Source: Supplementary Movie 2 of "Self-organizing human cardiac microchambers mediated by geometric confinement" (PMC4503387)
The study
The authors grow human induced pluripotent stem cells on small adhesive areas surrounded by a non-fouling PEG film that keeps cells inside the pattern. They then differentiate them towards heart cells with small molecules that modulate WNT signalling, and test how geometric confinement affects the process.

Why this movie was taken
It follows cells during the first differentiation step, after about 3 days of growth to fill the pattern. One circular pattern, 400 µm in diameter, is shown. The cells are WTC hiPSCs treated with the GSK3 inhibitor CHIR99021 (12 µM), which activates WNT/β-catenin signalling to induce mesoderm. The greyscale signal is most likely the nuclear marker H2B-mCherry used for tracking, so each bright spot would be a nucleus; no label in the frames confirms this. The methods give one image every 30 min for 24 h, on an automated microscope at 37 °C and 5% CO2. No clock or scale bar is printed. The paper does not explain the horizontal break across the first frame.

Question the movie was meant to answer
How do cells move and distribute within a confined circular colony during 24 h of CHIR treatment, and does this depend on position in the pattern?

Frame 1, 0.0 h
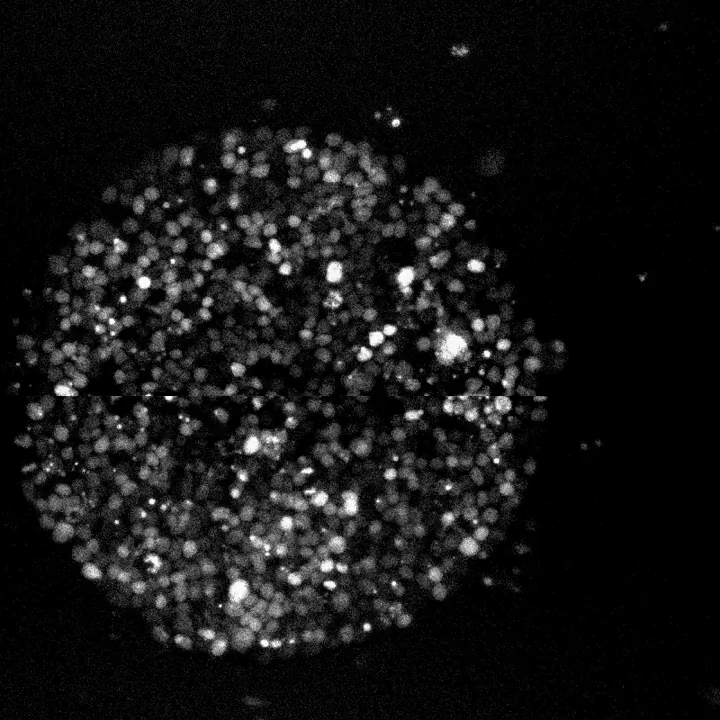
Human iPSCs grow as a cohesive epithelium, held together by E-cadherin junctions and anchored through integrins to the adhesive disc; the surrounding PEG gives them nothing to grip, so growth raises crowding instead of area. CHIR99021 blocks GSK3, which lets β-catenin escape degradation, enter the nucleus and switch on mesoderm genes such as Brachyury. In other pluripotent cultures this leads to an epithelial-to-mesenchymal transition, with looser junctions and more motile cells. The experiment asks whether cells so induced redistribute differently at the rim, where neighbours lie on one side only, than in the interior.

For now the cells fill the disc as a crowded sheet: hundreds of rounded nuclei, presumably marked by H2B-mCherry, reach a fairly sharp circular boundary, with little outside except scattered specks. Nuclei look dimmer in parts of the interior, but no dense ring or central mound stands out; depth and focus could explain the difference. The colony is also turning over. Small, intense bars are probably condensed mitotic chromosomes, while clustered fragments and a large bright clump suggest dying cells or debris on the sheet. The break across the middle cuts through nuclei, so it is probably an image-joining or scan fault, not a gap in the tissue.

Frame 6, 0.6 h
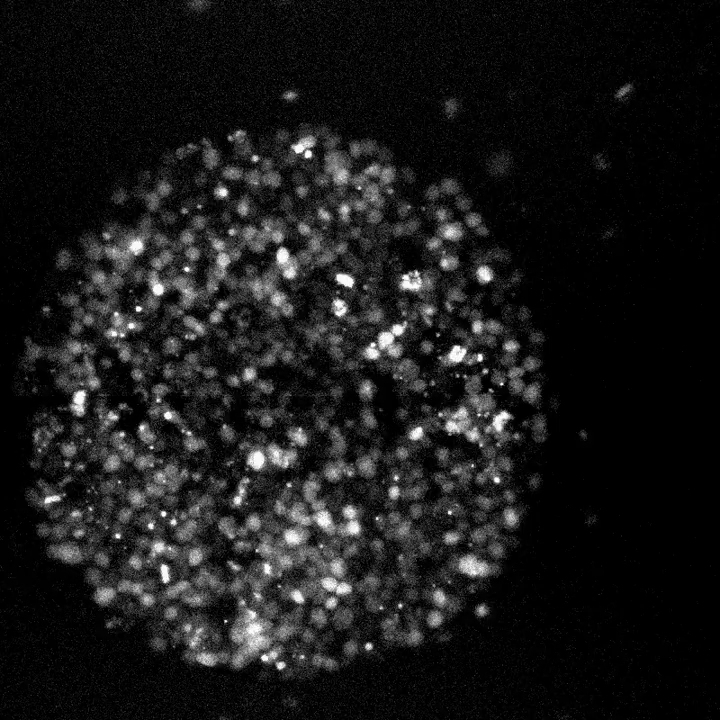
The colony keeps proliferating in place, with no sign yet of collective rearrangement. Several cells appear to be moving through mitosis: a C-shaped chromatin mass in the lower-left interior is replaced by a compact bar, consistent with prometaphase chromosomes aligning into a metaphase plate, and a bright rounded nucleus in the upper interior likewise gives way to a bar. Half an hour is long enough for these steps. Its neighbour has turned ragged, which could be chromosome condensation or early nuclear fragmentation.

The large bright clump near the right side has shrunk to a smaller mass among fine fragments, probably dying material breaking up or washing away. The disc boundary and overall packing hold; most nuclei shift together, so this is mainly field drift, not migration. β-catenin is probably beginning to accumulate, but mesodermal transcription and junction remodelling usually take hours. Nuclei now continue across the former break, supporting an imaging fault.

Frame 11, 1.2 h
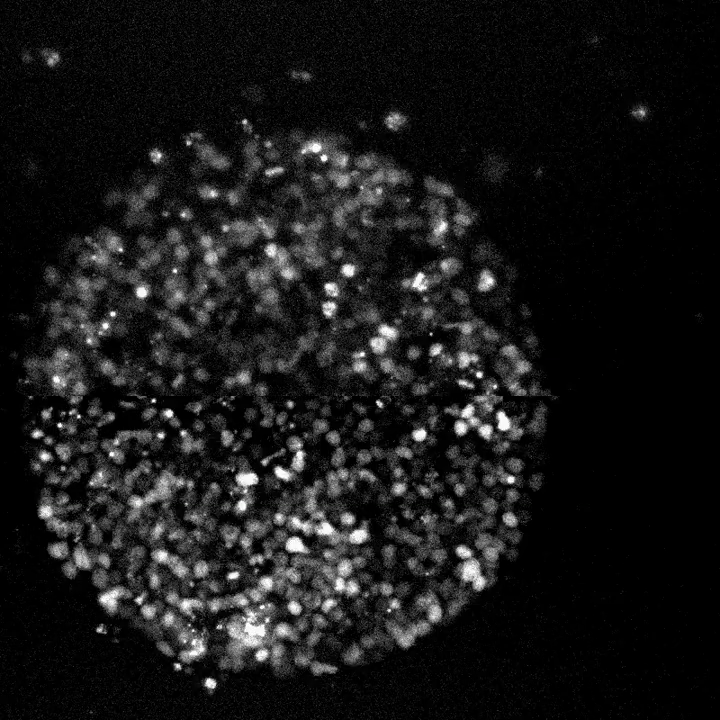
The colony is still dividing within its borders, and one upper-interior cell has probably completed chromosome separation. Its bar, read earlier as a metaphase plate, is replaced by two compact bright masses lying roughly across the former plate, as expected when sister chromatids are pulled to opposite spindle poles. Half an hour easily covers anaphase. The ragged neighbour persists as one compact mass, which favours chromosome condensation or mitotic delay over rapid fragmentation, though it does not settle the matter. In the lower interior, a bright rounded nucleus gives way to a broad bar, possibly another cell reaching metaphase.

Bright fragments along the lower rim suggest that cell death continues beside proliferation. The rim itself stays put, while nuclei away from the centre shift outward by about 3 µm on average. The break has returned with sharper nuclei below it than above, so the halves probably sample different focal planes; neither this small shift nor the apparent difference in packing can be taken as migration or an early CHIR response.

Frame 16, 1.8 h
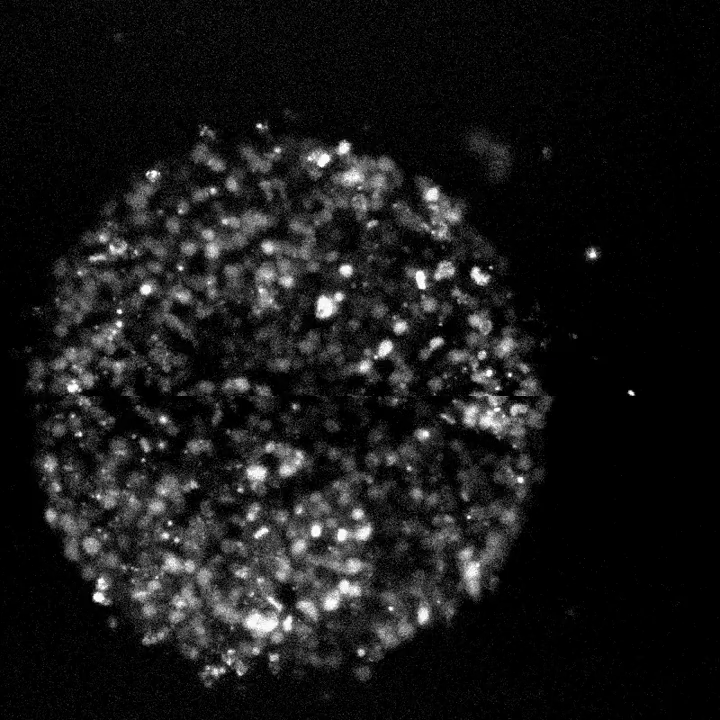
The colony keeps dividing and shedding dead cells inside an unchanged boundary, with no resolvable CHIR-driven migration after nearly two hours. That fits the lag expected between β-catenin stabilisation and any mesodermal loosening of junctions. In the lower interior, two compact, parallel chromatin masses now lie side by side, possibly sisters separating in anaphase, and two narrow bars nearby are probably metaphase plates seen edge-on.

The upper-interior division is less certain than I suggested: the cluster is now a large bright mass, a small spot and a separate compact nucleus. Separated sisters do not normally re-fuse, so overlapping cells, a shift in depth or a dying cell could explain this.

Fragments persist along the lower rim. Bright bodies outside the disc vanish or appear elsewhere, consistent with floating cells or debris that PEG does not hold. Nuclei in the lower half have blurred, so the darker, apparently sparser centre is probably a focus effect, not cells leaving.

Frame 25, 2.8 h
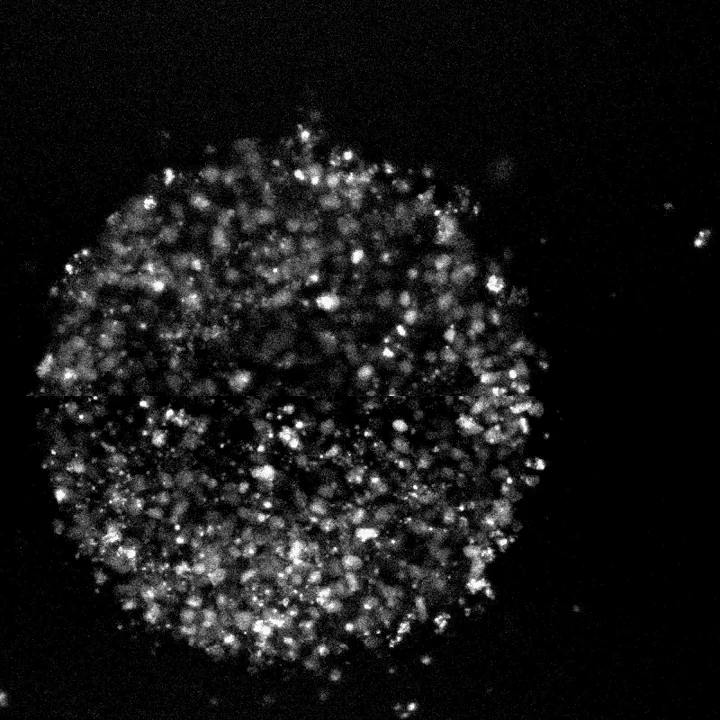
Cell death now appears to be outpacing visible division. Nuclear fragments have multiplied over the last hour, most densely in the lower half. Just below the centre, a cluster of whole nuclei gave way to small bright pieces by 2.3 h and rounder bodies by 2.8 h, consistent with apoptotic chromatin condensing and breaking up. At the lower-right rim, a smooth bright mass became ragged beside a notch in the colony edge, suggesting that dying cells are losing their hold on neighbours and substrate. Crumbling clusters also line other parts of the rim. CHIR is cytotoxic to human pluripotent cells, more so in dense cultures (PMC5989659); imaging stress could contribute, and sharper focus in the lower half may exaggerate the increase.

The colony also begins to pull in: it narrows by about 3 to 4% from side to side, and nuclei near the rim move inward by about 2 µm on average, mostly after 2.3 h. Loss of dying rim cells or early contraction could each do this.

The compact parallel chromatin pair is gone, with softer nuclei nearby, perhaps daughters decondensing. The large upper-interior mass persists, so my earlier anaphase reading there now looks unlikely; a dying or arrested cell fits better.

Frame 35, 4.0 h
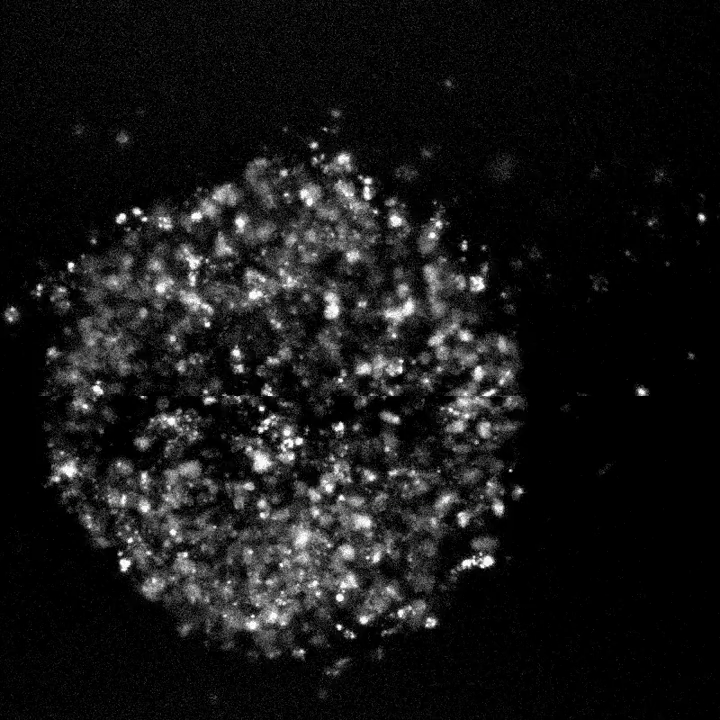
The whole colony is now contracting: its nuclei move inward together as the outline shrinks, deepening the pull-in that began before 2.8 h. Between 2.8 and 4.0 h all margins draw in and the colony narrows by roughly 5%. Away from the centre about nine in ten tracked nuclear patches shift inward, by about 6 µm near the rim and 4 µm further in, while the centre barely moves; stage drift would carry opposite sides the same way. The upper-left and lower-right edges have straightened, as expected if contractile actomyosin is tensing the sheet between its remaining adhesions, though no actin is imaged. Other hiPSC colonies also retract their edges soon after CHIR, even when caspases are blocked, so death is not required (PMC13108843). Shedding of rim cells probably adds to the narrowing here, and a changing focal plane to some of it.

At the lower-right notch, the edge has receded past a fragmented chromatin cluster, leaving it nearly isolated. More loose bodies appear beyond the upper-right rim, consistent with shedding onto non-adhesive PEG. Fragments persist below the centre, so dying cells there are not quickly cleared. The upper-interior mass is now two-lobed, but its long persistence still favours an arrested or dying cell. This is too early to attribute confidently to mesodermal EMT.

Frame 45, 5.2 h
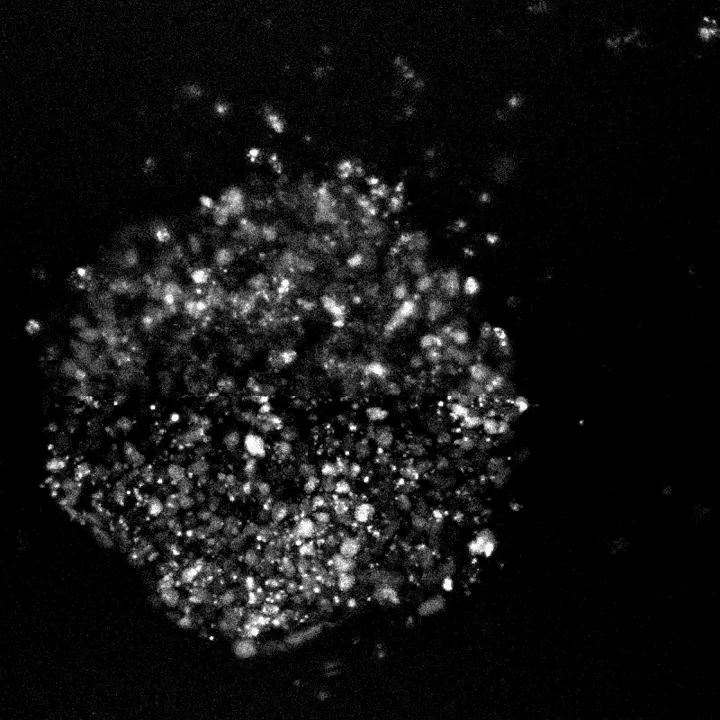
The colony keeps drawing its cells inward even though its average width has stopped falling. From 4.0 to 5.2 h nuclei at all distances from the centre shift inward by about 3 to 4.5 µm, most consistently midway out, where nine in ten do so. Crowding therefore moves toward the centre, whose nuclear signal now matches or exceeds that nearer the rim in both halves. Segments of the rim recede and straighten: the upper-right margin retreats past several bright bodies that now lie outside, and the lower rim flattens between more fixed corners. Along the lower and lower-left edges, elongated nuclear profiles lie parallel to the boundary. Rim cells are probably being stretched between remaining adhesions, possibly by a contractile actomyosin belt. Some of these profiles are long enough to be several nuclei end to end.

Apoptotic debris remains abundant, though sharper focus below the break exaggerates its increase there. The cluster of round bodies just below the centre is largely gone by 4.6 h, so at least some dying cells are removed or dispersed faster than I suggested, while the large mass beside it persists. The lower-right fragments now form a compact body at the rim. Mesodermal EMT remains unproven.

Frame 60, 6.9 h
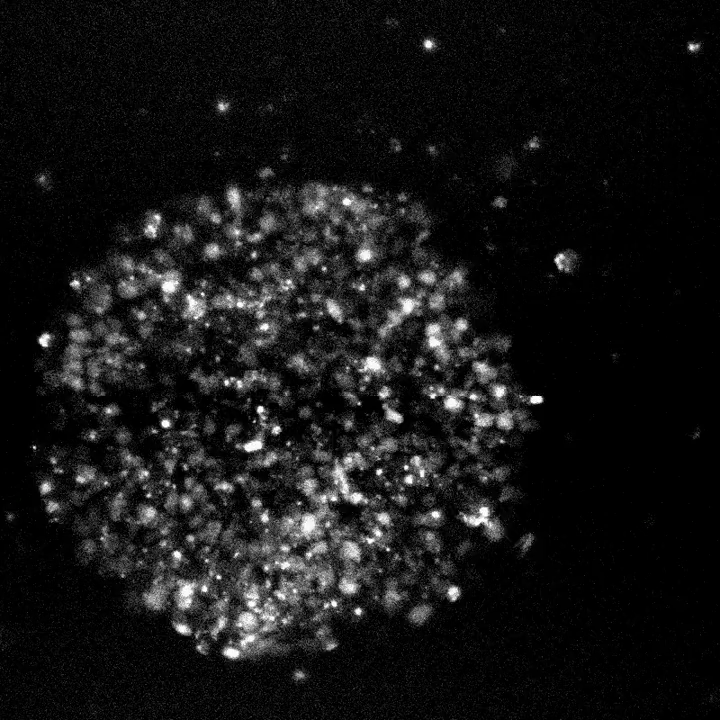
The colony has stopped contracting and its cells have turned back outward. Between 5.2 and 6.9 h about four in five nuclei away from the centre move outward, by 3 to 4 µm on average, on the left, right, top and bottom alike, while the centre stays still. Continuous contraction therefore does not fit; a transient pull followed by relaxation or re-spreading over adhesive area does. The margin has not yet recovered evenly. The straight lower-left edge bows outward by about 8 µm, the upper-right stays hollow, and the top recedes by roughly 15 µm, so overall width barely changes.

The top recedes as the colony loses attached debris: the ragged bright clusters along that rim are gone by 6.3 h, and fewer bodies lie just outside. The compact body at the lower-right rim lengthens, then breaks up, as expected of a dying cell. Fine fragments in the lower half look fewer, but softer focus there exaggerates the drop.

Just below the centre, the persistent large chromatin mass becomes irregular, then a compact bar, consistent with a delayed metaphase plate or with collapsing chromatin.

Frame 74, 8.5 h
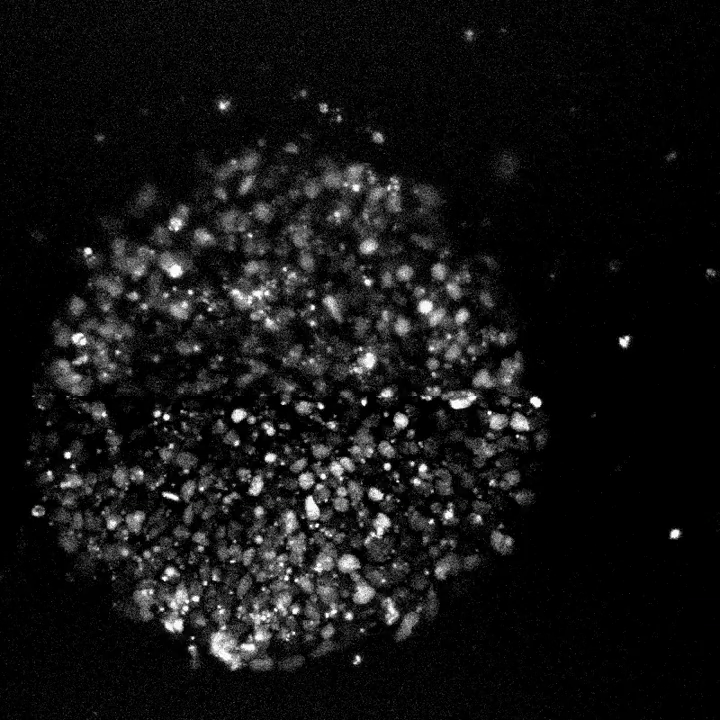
The colony is re-spreading, and its cells are moving outward together. From 6.9 to 8.5 h, 95% of tracked nuclear patches in the outer third move outward, by about 8 µm on average, and those midway by about 5 µm, while the centre stays still. Top and bottom, left and right move in opposite directions, whereas a blurred speck beyond the disc stays fixed, so neither drift nor a single focus change explains it. The colony lengthens by roughly 8% from top to bottom but barely widens: upper-rim nuclei appear beyond their former margin by 7.5 h, the lower edge moves out, and the hollow upper-right starts to fill. Rim cells are probably regaining adhesive area, with inner cells following.

At the lower-right rim, a rounded nucleus becomes elongated parallel to the edge by 8.5 h, suggesting that its cell is flattening or being stretched along the boundary. The fragmented right-rim cluster is gone by 7.5 h, probably shed. Just below the centre, the compact bar gives way to a rounded mass nearby, with no sister pair, so a delayed metaphase remains unconfirmed. A narrow new bar in the lower-left interior could be a metaphase plate, so division probably continues alongside death. This spreading fits loosening junctions, but does not demonstrate mesodermal EMT.

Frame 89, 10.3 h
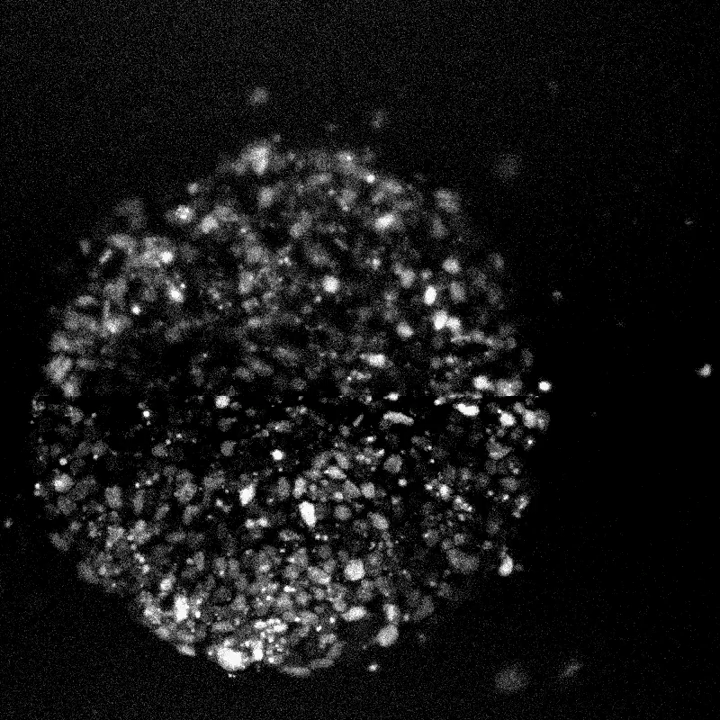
The outward movement continues and now involves most of the colony. From 8.5 to 10.3 h, nine in ten tracked nuclear patches outside the centre move outward by about 7 µm, in every direction around the disc, and central ones by about 3 µm. The left and right margins also advance, widening the colony by about 3%. As cells move out, nuclear signal in the central half falls from nearly 0.9 to about 0.7 of that nearer the rim, in both halves. The centre-left stays dim even when nearby nuclei are sharp, so redistribution probably contributes, though cells there may also lie at another depth.

Just below the centre, a rounded nucleus lengthens step by step to more than twice its width by 10.3 h. Its cell is probably stretching or squeezing between neighbours, as cells losing epithelial packing can do, but one nucleus cannot establish mesodermal EMT.

Cell death continues: at the lower rim, fragments beside the persistent bright clump become a denser cluster. At the lower-right rim, a rounded nucleus condenses into a narrow, intense body by 9.7 h and stays so at 10.3 h, fitting a metaphase plate or early apoptosis.

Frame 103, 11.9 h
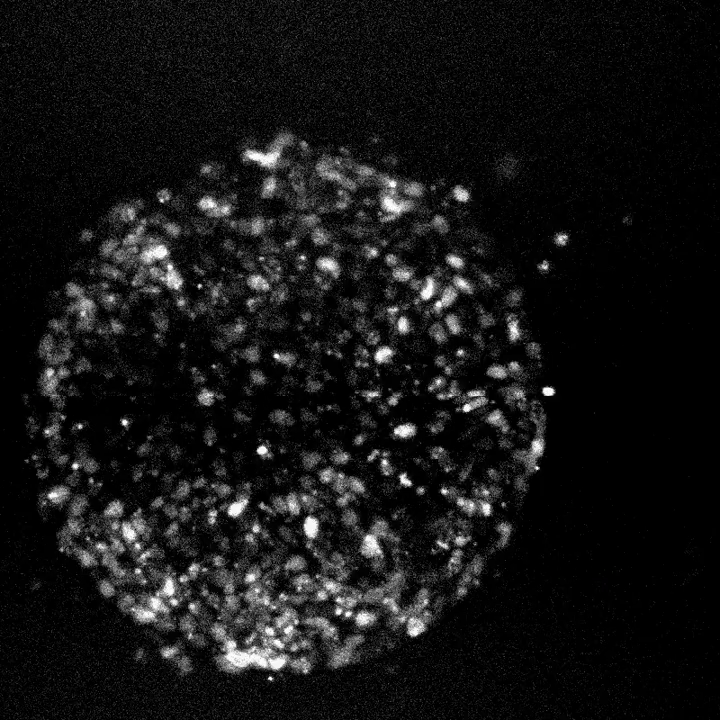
The colony-wide outward movement continues, though it is slowing. From 10.3 to 11.9 h, nearly nine in ten tracked nuclear patches outside the centre still move outward, by about 4 to 6 µm and in all directions around the disc. Three bright nuclei above and below the centre move further than most, and individual ones have now been displaced steadily by 15 to 25 µm since the spreading began. The margins reach roughly their starting width. One nucleus in the lower interior moves inward and one at the lower rim slides along the boundary, so cells also pass one another. Loosening E-cadherin junctions after β-catenin activation could permit this, as could re-spreading of a sheet that is still joined; EMT remains unmeasured. Central nuclear signal falls further, to about 0.6 of that nearer the rim in both halves, as expected if cells leave the centre, although depth or weaker H2B signal remain possible.

The elongated nucleus just below the centre becomes compact and oval again, so its stretching was reversible and weak evidence for EMT. At the lower-right rim, the condensed body lies outside the edge by 10.9 h and is gone by 11.7 h, favouring shedding of a dying cell over metaphase. Nuclei then line that rim more continuously, possibly filling the gap.

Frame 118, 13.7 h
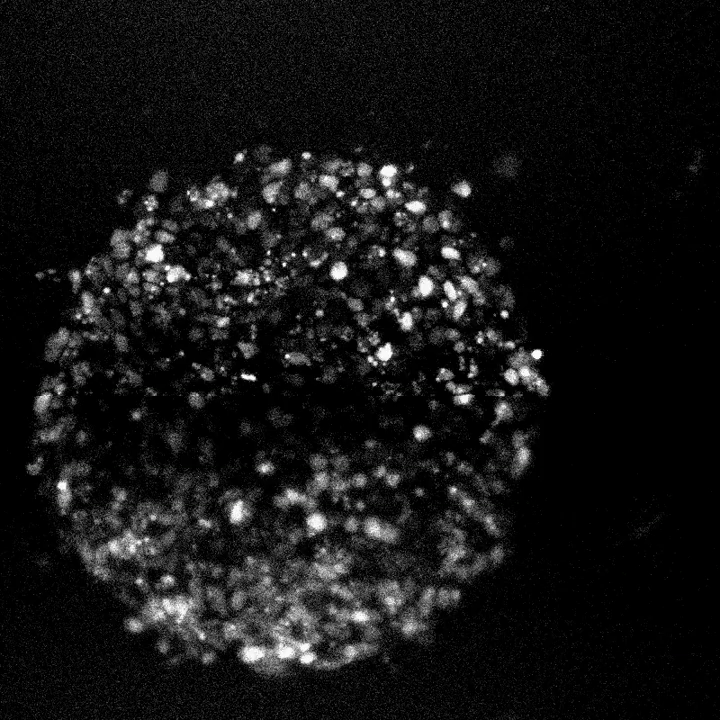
The outward flow is ending at the rim but lingers in the interior, leaving the colony uneven inside a nearly fixed outline. From 11.9 to 13.7 h about nine in ten tracked central patches still move outward, by about 4 µm, those midway by about 2 µm, while nuclei near the rim no longer move on average. Cells probably reach the limit of the adhesive disc and pack there, since PEG allows no further spreading. Nuclei are therefore denser or brighter toward the rim than at the centre. When each half comes into sharp focus, the lower at 13.1 h and the upper at 13.7 h, its central part still shows fewer and dimmer nuclei, so blur is unlikely to be the whole cause; depth or weaker H2B signal remain possible. Single nuclei differ: one left of centre keeps moving outward, one right of centre moves about 12 µm outward, and some bright upper nuclei edge slightly back.

Near the centre, a narrow chromatin bar appears by 12.5 h and turns through much of a right angle by 13.7 h without shifting. It is probably a metaphase plate on a rotating spindle, slow to enter anaphase. Elongated nuclei at the top rim give way to rounder ones as that edge recedes slightly. Fragments persist; focus exaggerates their increase above.

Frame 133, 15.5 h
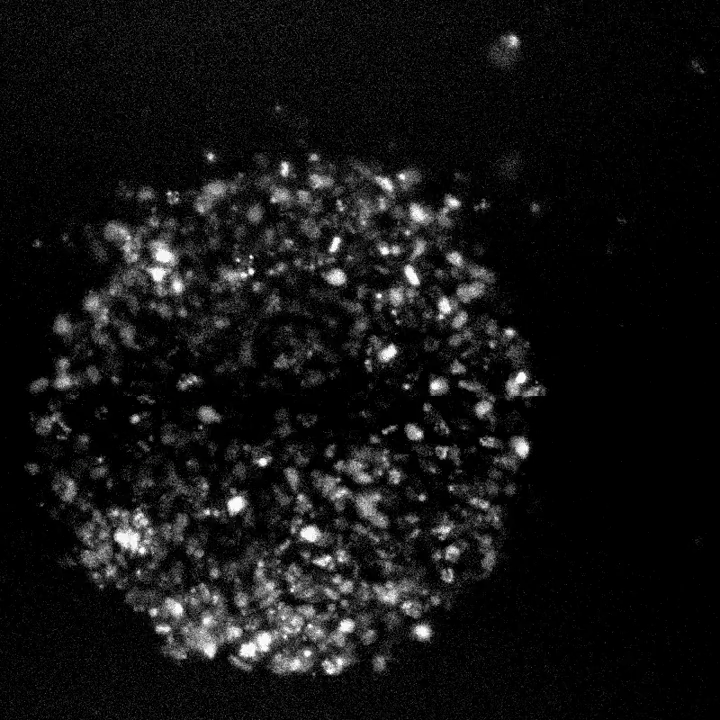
The colony is still actively dividing, so CHIR has not stopped its cell cycle. Just below the centre, a narrow chromatin bar appears by 14.3 h, holds its place at 14.9 h and is gone by 15.5 h, as expected of a metaphase plate. Two more bars join it nearby at 14.9 h. By 15.5 h others stand out in the upper half, one where an oval nucleus had been. Sharper focus at 14.9 h inflates that count, and no sister pairs confirm anaphase. The rotating plate is gone by 14.3 h, outcome unseen.

Below the centre, interphase nuclei look oval to spindle-shaped and point in varied directions at 14.9 h, beside one very large nucleus, perhaps polyploid or flattened. This suggests looser, less epithelial packing, but focus may simply have revealed it.

The sparse, dim centre persists when both halves are sharp, further weakening blur as its cause. Two bright lower-interior nuclei drift in opposite directions by 15.5 h, while most others stay put: local jostling, not outward flow.

